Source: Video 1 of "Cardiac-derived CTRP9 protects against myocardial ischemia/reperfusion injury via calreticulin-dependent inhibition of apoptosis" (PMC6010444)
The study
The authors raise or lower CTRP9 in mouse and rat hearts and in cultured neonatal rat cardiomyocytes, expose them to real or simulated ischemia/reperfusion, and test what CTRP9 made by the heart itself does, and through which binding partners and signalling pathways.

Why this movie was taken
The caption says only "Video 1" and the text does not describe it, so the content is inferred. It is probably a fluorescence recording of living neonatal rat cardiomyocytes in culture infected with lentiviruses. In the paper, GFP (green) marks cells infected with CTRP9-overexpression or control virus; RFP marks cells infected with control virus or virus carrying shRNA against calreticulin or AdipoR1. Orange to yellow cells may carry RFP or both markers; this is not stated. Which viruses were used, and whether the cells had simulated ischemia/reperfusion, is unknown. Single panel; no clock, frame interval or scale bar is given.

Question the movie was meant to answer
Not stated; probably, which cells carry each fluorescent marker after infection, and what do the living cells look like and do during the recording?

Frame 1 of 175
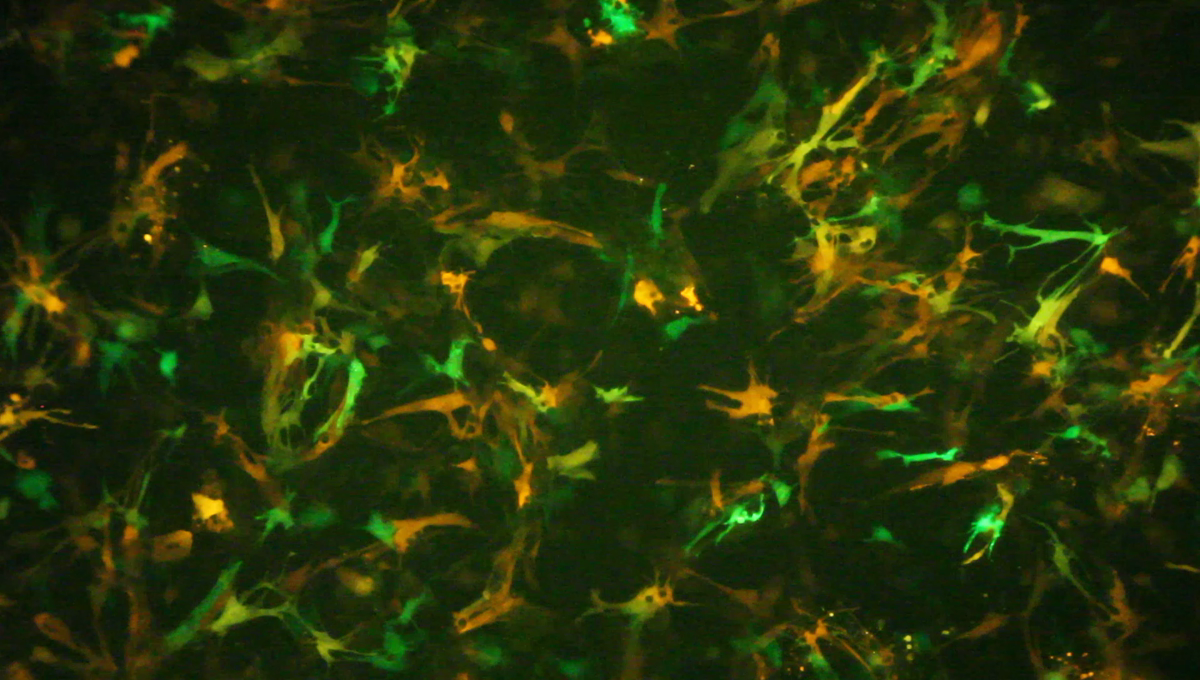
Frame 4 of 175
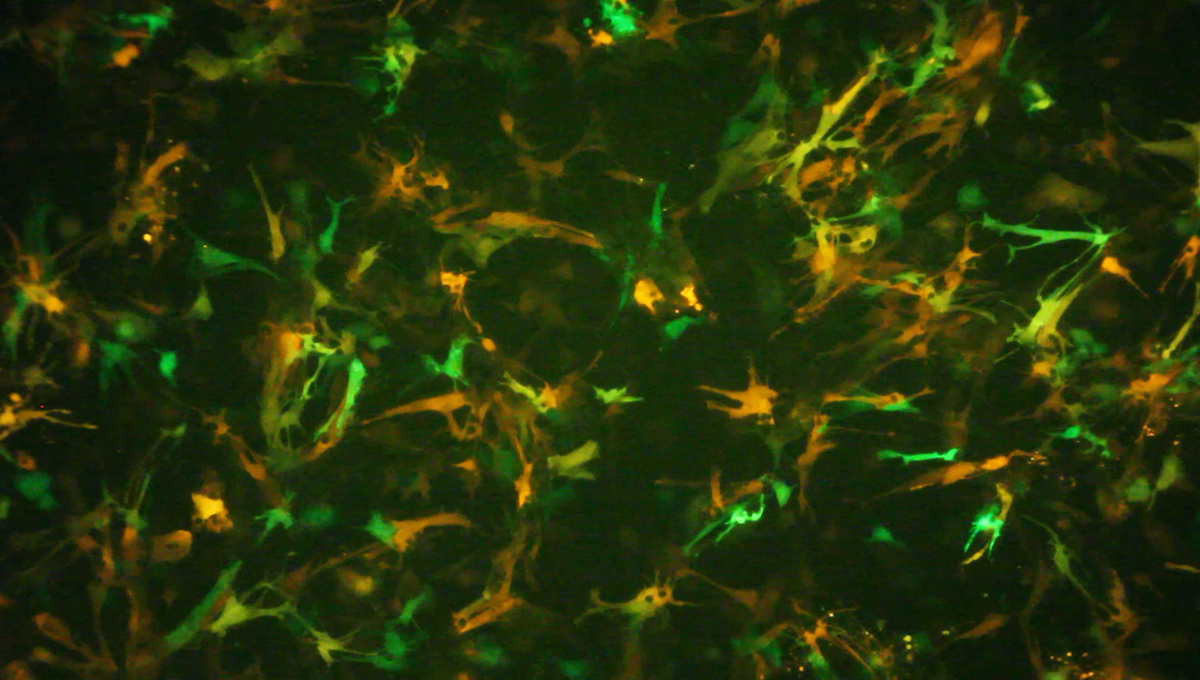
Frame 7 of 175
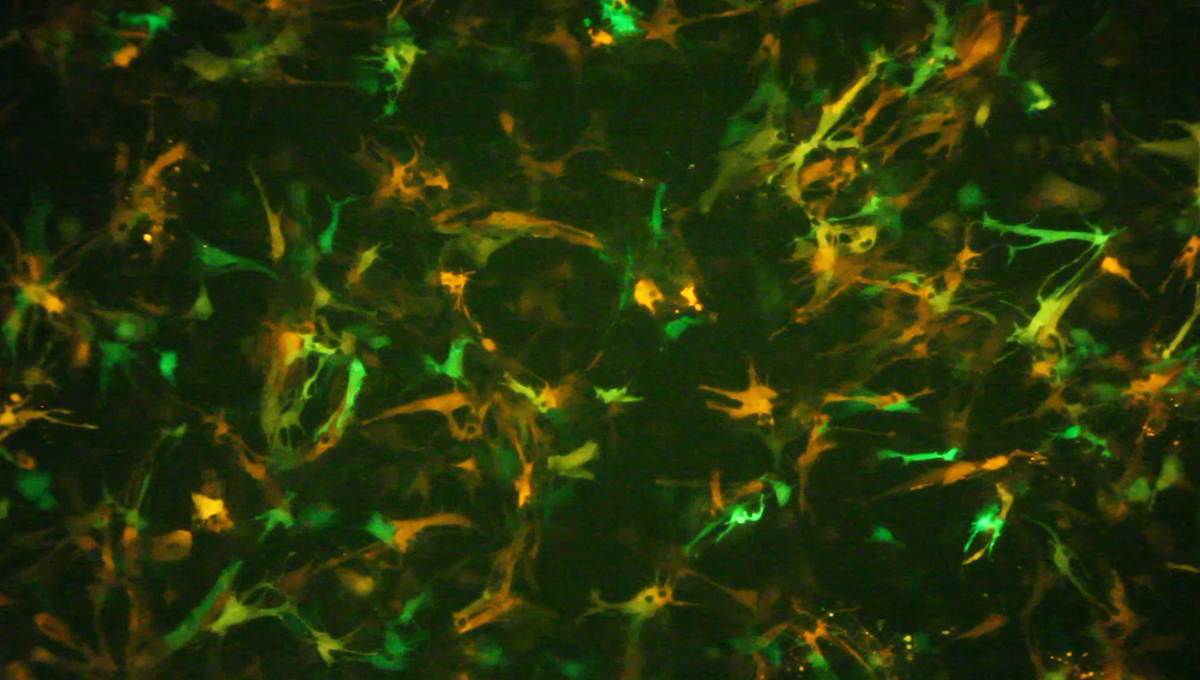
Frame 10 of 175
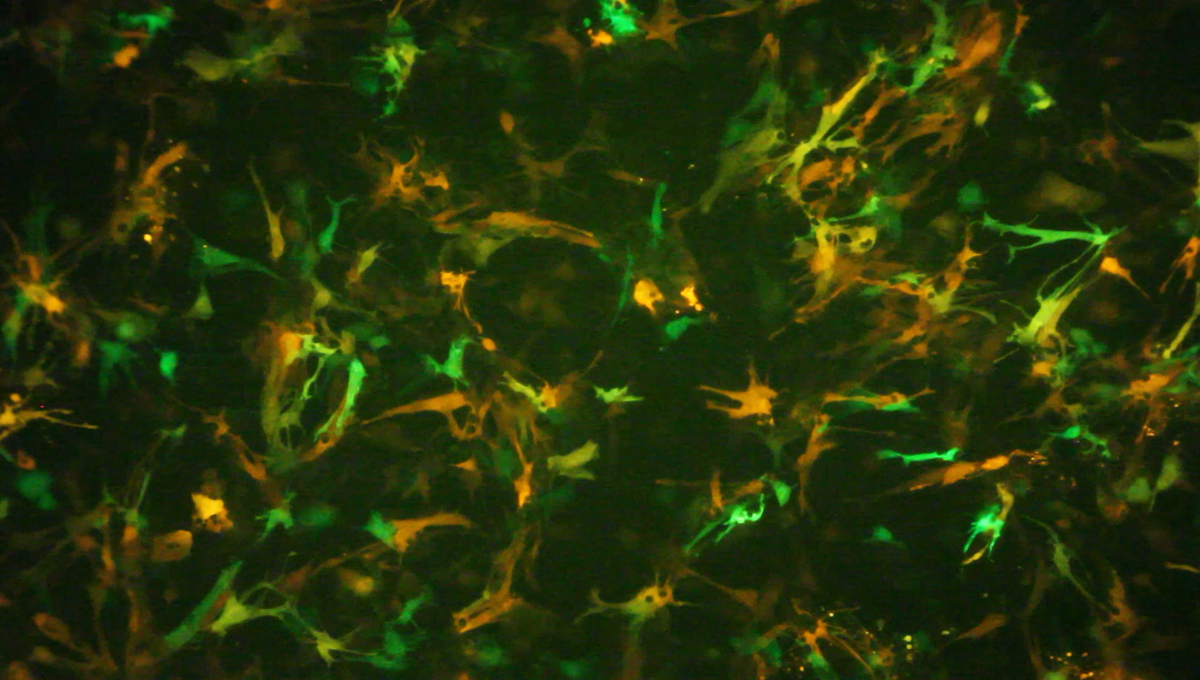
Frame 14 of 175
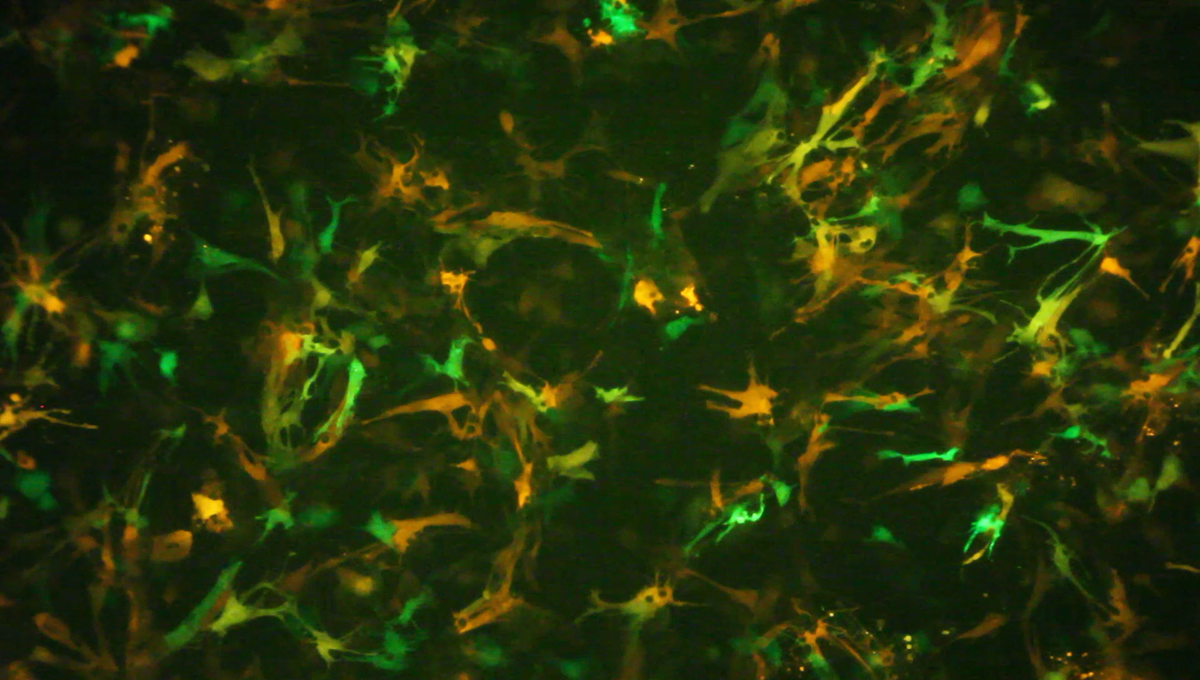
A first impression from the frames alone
Bright cells may be passengers, with the pulling done by faintly labelled or uninfected myocytes. The notes record that at each beat, bright cells of both markers converge on spots where labelling is faint, while several long bright arms stay still. Many bright cells are slender or star-shaped, show no visible striations, and border rounded unlabelled areas. One reading is that the virus labelled many fibroblasts or poorly contracting cells that surround or lie on top of unlabelled myocyte islands. If so, marker-positive cells would be a poor sample of cardiomyocytes in later marker-based comparisons. The convergence comes from the notes and the shapes from the frames. The cell identities are inference.

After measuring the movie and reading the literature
Some glowing heart cells shorten, others are pulled
In one movie of a beating rat heart-cell culture, 28 of 86 brightly labelled objects shorten along their length with each beat, 9 lengthen and 49 do neither by the chosen cut-offs, so the bright cells as a group do not look like mere passengers, although which cell type each one is was not tested.

First, what could not be done: no stain, phase image or second movie exists, so cell identity and the source of force are untested.

The culture beats. Tracking the whole movie shows a field-wide contraction every 12-14 frames, quick to rise and slower to relax. The motion is about a third of a pixel, yet almost identical in the two halves of the movie.

The reader's named place is partly right. The tip of the long red cell moves over a pixel toward a faint patch and is stretched, and the patch shows convergence. But a compact bright cell facing it shortens by 1.7% in step with the beat.

The wider claim, that faint tissue pulls while bright cells ride, is not supported. Sixteen of the 20 strongest convergence peaks do sit on dim pixels, but random strain imposed on the same picture puts 45-85% of its peaks there too. The bright area carries 14% of the convergence on 15% of the measured area.

Along their length, 28 of 86 bright objects shorten, 9 lengthen and 49 do neither by the chosen cut-offs; noise alone passes 0.5% in 3 of 86. Dim segments of the same length and direction are balanced: 92 shorten and 79 lengthen of 688. Bright objects have a median of -0.25%, dim ones +0.06% (p=0.001). Where a bright object shortens, the tissue beyond its end is stretched in 12 of 25 and shortens in 4, as if pulled, though the shared end point favours that result.

Several results go the other way. Fifty-eight of 86 do not shorten, 9 are stretched, large changes of either sign are no commoner in bright objects than in randomly directed dim segments, the difference is small and misses p<0.05 in some settings, and brightness does not predict shortening between objects. A bright cell may also be squeezed by an unseen one beneath.

The simplest account is a normal mixed culture in which labelled and unlabelled contractile cells tug on cells that do not contract. Shape does not identify fibroblasts, since branched beating cardiomyocytes are known. In a comparable lentivirus study, stains placed the transgene mainly in myocytes. None of the source paper's eight figures shows this field or a purity test, and its supplement could not be opened. The worry about mixed cell types is reasonable but familiar, and this movie adds little weight to it.

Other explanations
1) Most bright cells are passengers pulled by faint or unlabelled myocytes: about 15%. For: 58 of 86 not shortening, 9 of 86 lengthening, stretched RFP tip, 16 of 20 peaks on dim pixels. Against: peak positions match random strain; bright objects shorten more than matched dim segments. Compression by a cell underneath is not excluded.
2) Bright cells do most of the pulling: about 5%. For: small excess of shortening over dim segments. Against: 14% of convergence on 15% of area; no per-object trend with brightness.
3) Apparent strain from focus or brightness change: about 5%. For: affine area strain correlates with sharpness change, r=-0.61, so it is not used. Against: bright-object brightness changes <1%; end-to-end tracking allows for a brightness offset; some objects shorten and others lengthen in the same beats.
4) Slender or star shape means fibroblast: undecidable here; branched beating cardiomyocytes exist (PMC9313223).

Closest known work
Nearest: PMC5431527 (passages opened): lentivirus-infected neonatal rat myocyte cultures; notes fibroblasts are often present, stains alpha-actinin and vimentin, finds the transgene mainly in myocytes. Same worry, tested directly; differs by preplating, another vector, no strain map. It leans against the reader's reading. Also opened by passages: PMC4632504, fibroblast-myocyte mixtures by impedance; PMC9313223, branched beating cardiomyocytes from mouse hearts; PMC8606754, GFAT isoforms in myocytes and fibroblasts. Not opened, listing only: PMC6895104 and PMC3984432, image-correlation strain of beating cardiomyocytes. Left as new: only the marker-versus-strain count in this one movie, of small interest.

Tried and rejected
Raw list of convergence peaks: looked like pulling from dim areas, but random strain gave the same bias. Affine area strain (37 contracting, 11 expanding of 99): not relied on; tracks sharpness change and disagreed with end-to-end length at (321,294). First bright-v-dim counts: dim segments had random direction and lower sensitivity, so a matched control was added. Distance profile: less convergence at 12-26 px from bright cells, z up to 2.8, not relied on. Lag component not pursued.

